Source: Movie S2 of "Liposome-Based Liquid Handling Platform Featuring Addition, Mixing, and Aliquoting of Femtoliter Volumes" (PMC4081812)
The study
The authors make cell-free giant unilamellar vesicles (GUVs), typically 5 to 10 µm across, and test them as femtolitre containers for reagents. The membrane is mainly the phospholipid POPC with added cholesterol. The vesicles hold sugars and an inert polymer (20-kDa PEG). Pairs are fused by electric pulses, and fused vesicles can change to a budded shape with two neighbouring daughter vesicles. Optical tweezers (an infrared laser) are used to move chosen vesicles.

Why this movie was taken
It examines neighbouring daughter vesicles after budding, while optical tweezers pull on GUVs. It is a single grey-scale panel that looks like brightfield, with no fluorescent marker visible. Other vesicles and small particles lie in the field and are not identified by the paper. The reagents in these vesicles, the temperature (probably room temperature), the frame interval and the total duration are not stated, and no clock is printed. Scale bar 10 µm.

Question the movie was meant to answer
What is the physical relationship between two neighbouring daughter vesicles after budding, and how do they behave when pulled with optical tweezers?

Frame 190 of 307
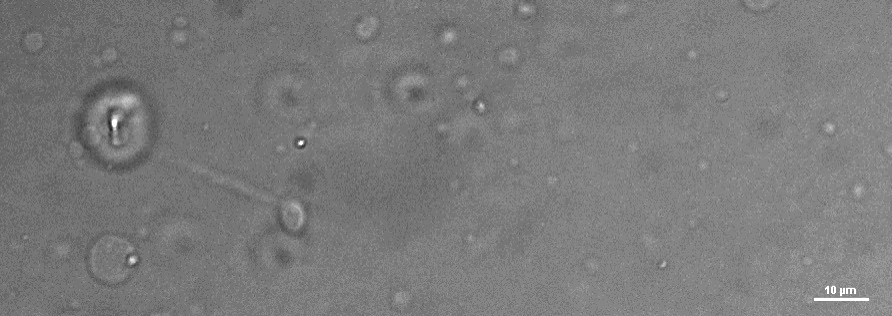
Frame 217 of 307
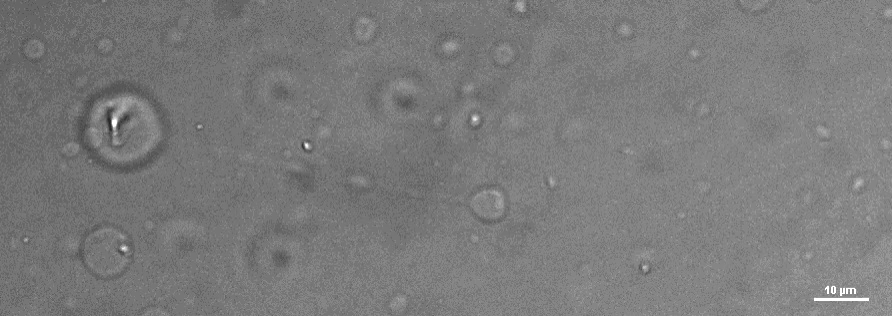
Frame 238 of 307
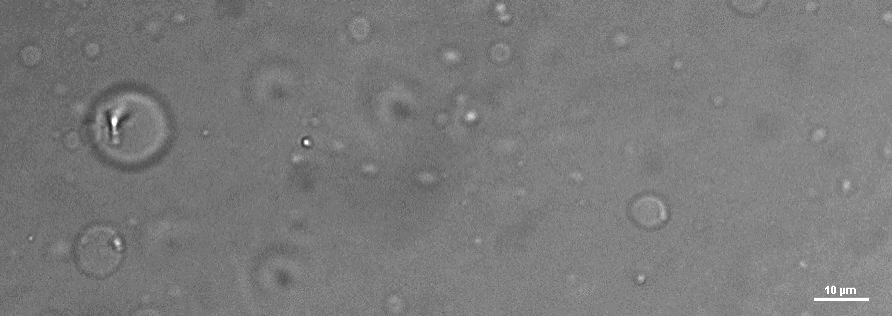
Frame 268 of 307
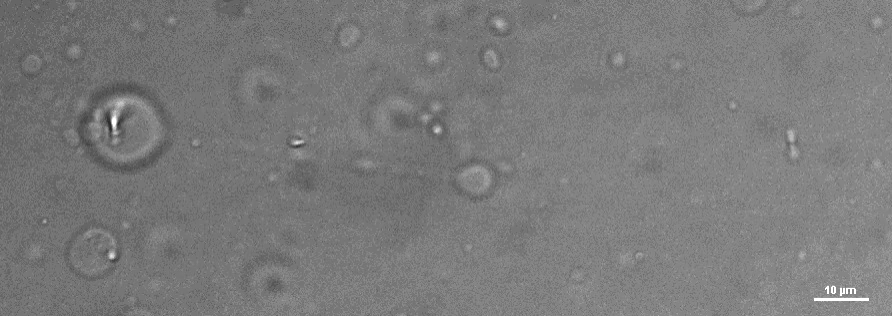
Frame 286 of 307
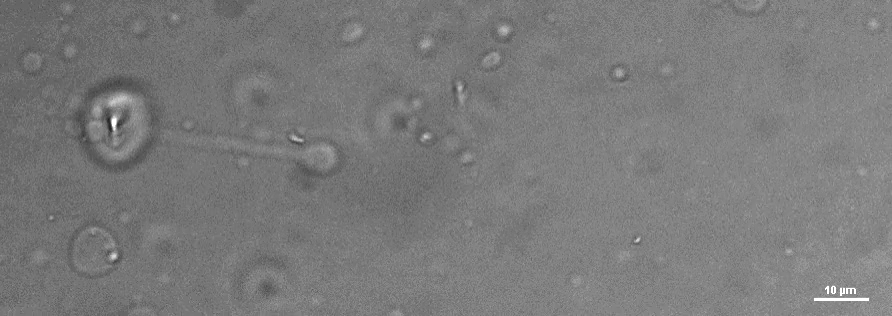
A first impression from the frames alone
Tube swellings ride the stretching tube for a long time and take a different relative path on recoil. Frames: as the small daughter is pulled out, the wide band breaks into a thin line with compact swellings. Two of them travel outward together through frame 254. By my rough reading of the sheets, the leading one shifts from about 0.65 of the way to the small daughter (frame 217) to about 0.56 (frames 245-254). During recoil it is back at about 0.65 by frame 263 and nearer 0.7 by frame 268, before blending into the widening band. Inference: the swellings are lumen fluid trapped on a hollow tube. The changing fraction suggests that lipid supply and uptake at the two ends is unequal and direction-dependent. On recoil the span beside the small daughter seems to shorten first. Tension-driven pearling is known, but long-lived swellings that act as material markers of lipid flow are a useful and unexpected readout.

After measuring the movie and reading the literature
Beads on a stretched vesicle tube lag behind
In one vesicle pair, the tube stretched between the two vesicles gathered into bright beads that moved along it and, when the tube snapped back, retraced a different path from the one they took on the way out.

The tests that would settle the cause, lumen and membrane dyes, force, a clock and repeated pulls, cannot be run on this movie, and the one repeat inside it came out mixed. What follows concerns one vesicle pair.

When the pair is pulled apart the second time, the lipid tube does not stay uniform. A pale continuous band gathers into discrete swellings that survive the rest of the pull and most of the snap-back, then dissolve into the widening band. Two could be tracked. They sit on the line between the daughters and move with the pulled vesicle far more than surrounding particles do (slopes 0.45 and 0.35, against 0.13 or less), so they very probably belong to the tube. Similar swelling is present in the first pull too.

The first reader's numbers hold. The leading swelling falls from 0.66 to 0.55 of the way along during the pull, then climbs through 0.60, 0.65 and 0.69 to 0.71 on recoil. At equal length it is 0.05-0.06 higher on recoil, at five of five points. The following swelling agrees clearly at one of two. Measured against its own drift the effect is more modest: the leading swelling wanders by up to 11 px during the pull, and the recoil offset is 10-31 px. The jump of 21-31 px within two images of release still exceeds any two-image wander (7 px). The span beside the small daughter shortens first, about 70% of the early change from 40% of the length.

One detail needs correcting: the two swellings do not simply ride together. Their spacing contracts, then expands, while the tube lengthens steadily. A strict lipid marker should not do that unless the tube between changes calibre, so unequal lipid supply is possible but not shown. A simpler reading is that swellings lag behind whichever vesicle moves. In the first pull, moving the big vesicle gave its neighbouring span 0.21 of the lengthening although it was 0.10 of the tube; moving the small one gave 0.11 +/- 0.05, a difference of only about two errors. Late in the second pull the lag vanishes at unchanged speed, which no fixed drag explains. That swellings hold fluid is inferred.

The source paper reports the tube and its easy stretching, nothing more; its other movies show no stretched tube. Tension-driven bulging of tethers is published, and membrane flow past a bulge has been treated in theory. What remains unreported, as far as a limited search shows, is the path of swellings through one pull and recoil: a tidy new case of known tube physics, seen clearly in one of two cycles.

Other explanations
1. Material markers of unequal, direction-dependent lipid supply (first reader), about 25% as the cause of the loop. FOR: unequal span shares and the offset. AGAINST: A-B spacing first shrinks then grows during steady pulling, so either they slide or the tube between them changes calibre; the side that gains seems to depend on which end moves. Not excluded without a membrane dye.
2. Spontaneous wander of swellings along the tube makes the loop by chance, about 12%. FOR: correlated residuals, wander up to 10.9 px over 3 images; n=1 cycle. AGAINST: A is offset 20.7-31.3 px within two images of release, when the largest two-image wander in the pull is 7.4 px; the offset starts with release.
3. Small vesicles or debris inside or stuck to the tube, about 10% (an alternative to pearling). FOR: unidentified particles fill the field; brightness has no trend. AGAINST: no compact peaks at 187-196, then condensation and dissolution.
4. External particles beside the axis, about 3%. AGAINST: slopes 0.45/0.35 against 0.13 or less in neighbours, positions on the tube line. FOR: neighbours do show weak entrainment; blobs D and E of the first pull are of uncertain kind.
5. Tracking, edge-choice or stage artefact, about 2%. AGAINST: four pole choices and the centre definition agree; a second centroid agrees on spacing.

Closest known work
Nearest opened: PMC11900186 (passages): an abrupt tension rise makes bulges on tethers pulled from plasma-membrane vesicles, mainly at three-way junctions. Same: tension-driven bulging of tubes held by tweezers. Differs: branched tethers; no bead position through pull and recoil in the passages read. LEFT AS NEW: only the position of swellings against tube length through one pull and recoil, on an unbranched tube between two free vesicles.
PMC6334941 (opened, passages): theory of drag on a solid sphere in a tether; membrane flows past the bulge, and tension differences can drive flow (cites Dommersnes 2005, Marangoni transport in lipid nanotubes, not read). Differs: solid cargo, theory only.
PMC3211838 (opened, passages): nanotube between two vesicles, diameter against length; no swellings in the passages read.
PMC5576516 (opened, passages): friction limits lipid flow into protein-coated tubes; it states bare tethers do not show this tension rise, which speaks against a strong tension lag here.
PMC10744658, PMC8832490, PMC4384090 (not opened; search results): tubes pulled from giant vesicles.
Bar-Ziv and Moses pearling: recalled, not read.

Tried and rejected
First-pull tracking with a wide search window jumped to the big vesicle's dark rim; discarded and redone with tight seeds. First-pull loop test was mixed: C is higher on recoil at L=445 (0.128 against about 0.09-0.10) but not at L=353 (0.085 against about 0.08), a check. Blobs D and E lie near the axis but may be outside objects; not used. A weaker third spot on the strips was not scored. B's offset at 265 lies below its pull range and is extrapolated, so not counted. Searches found no swelling position through pull and recoil, but cover open titles and abstracts only.

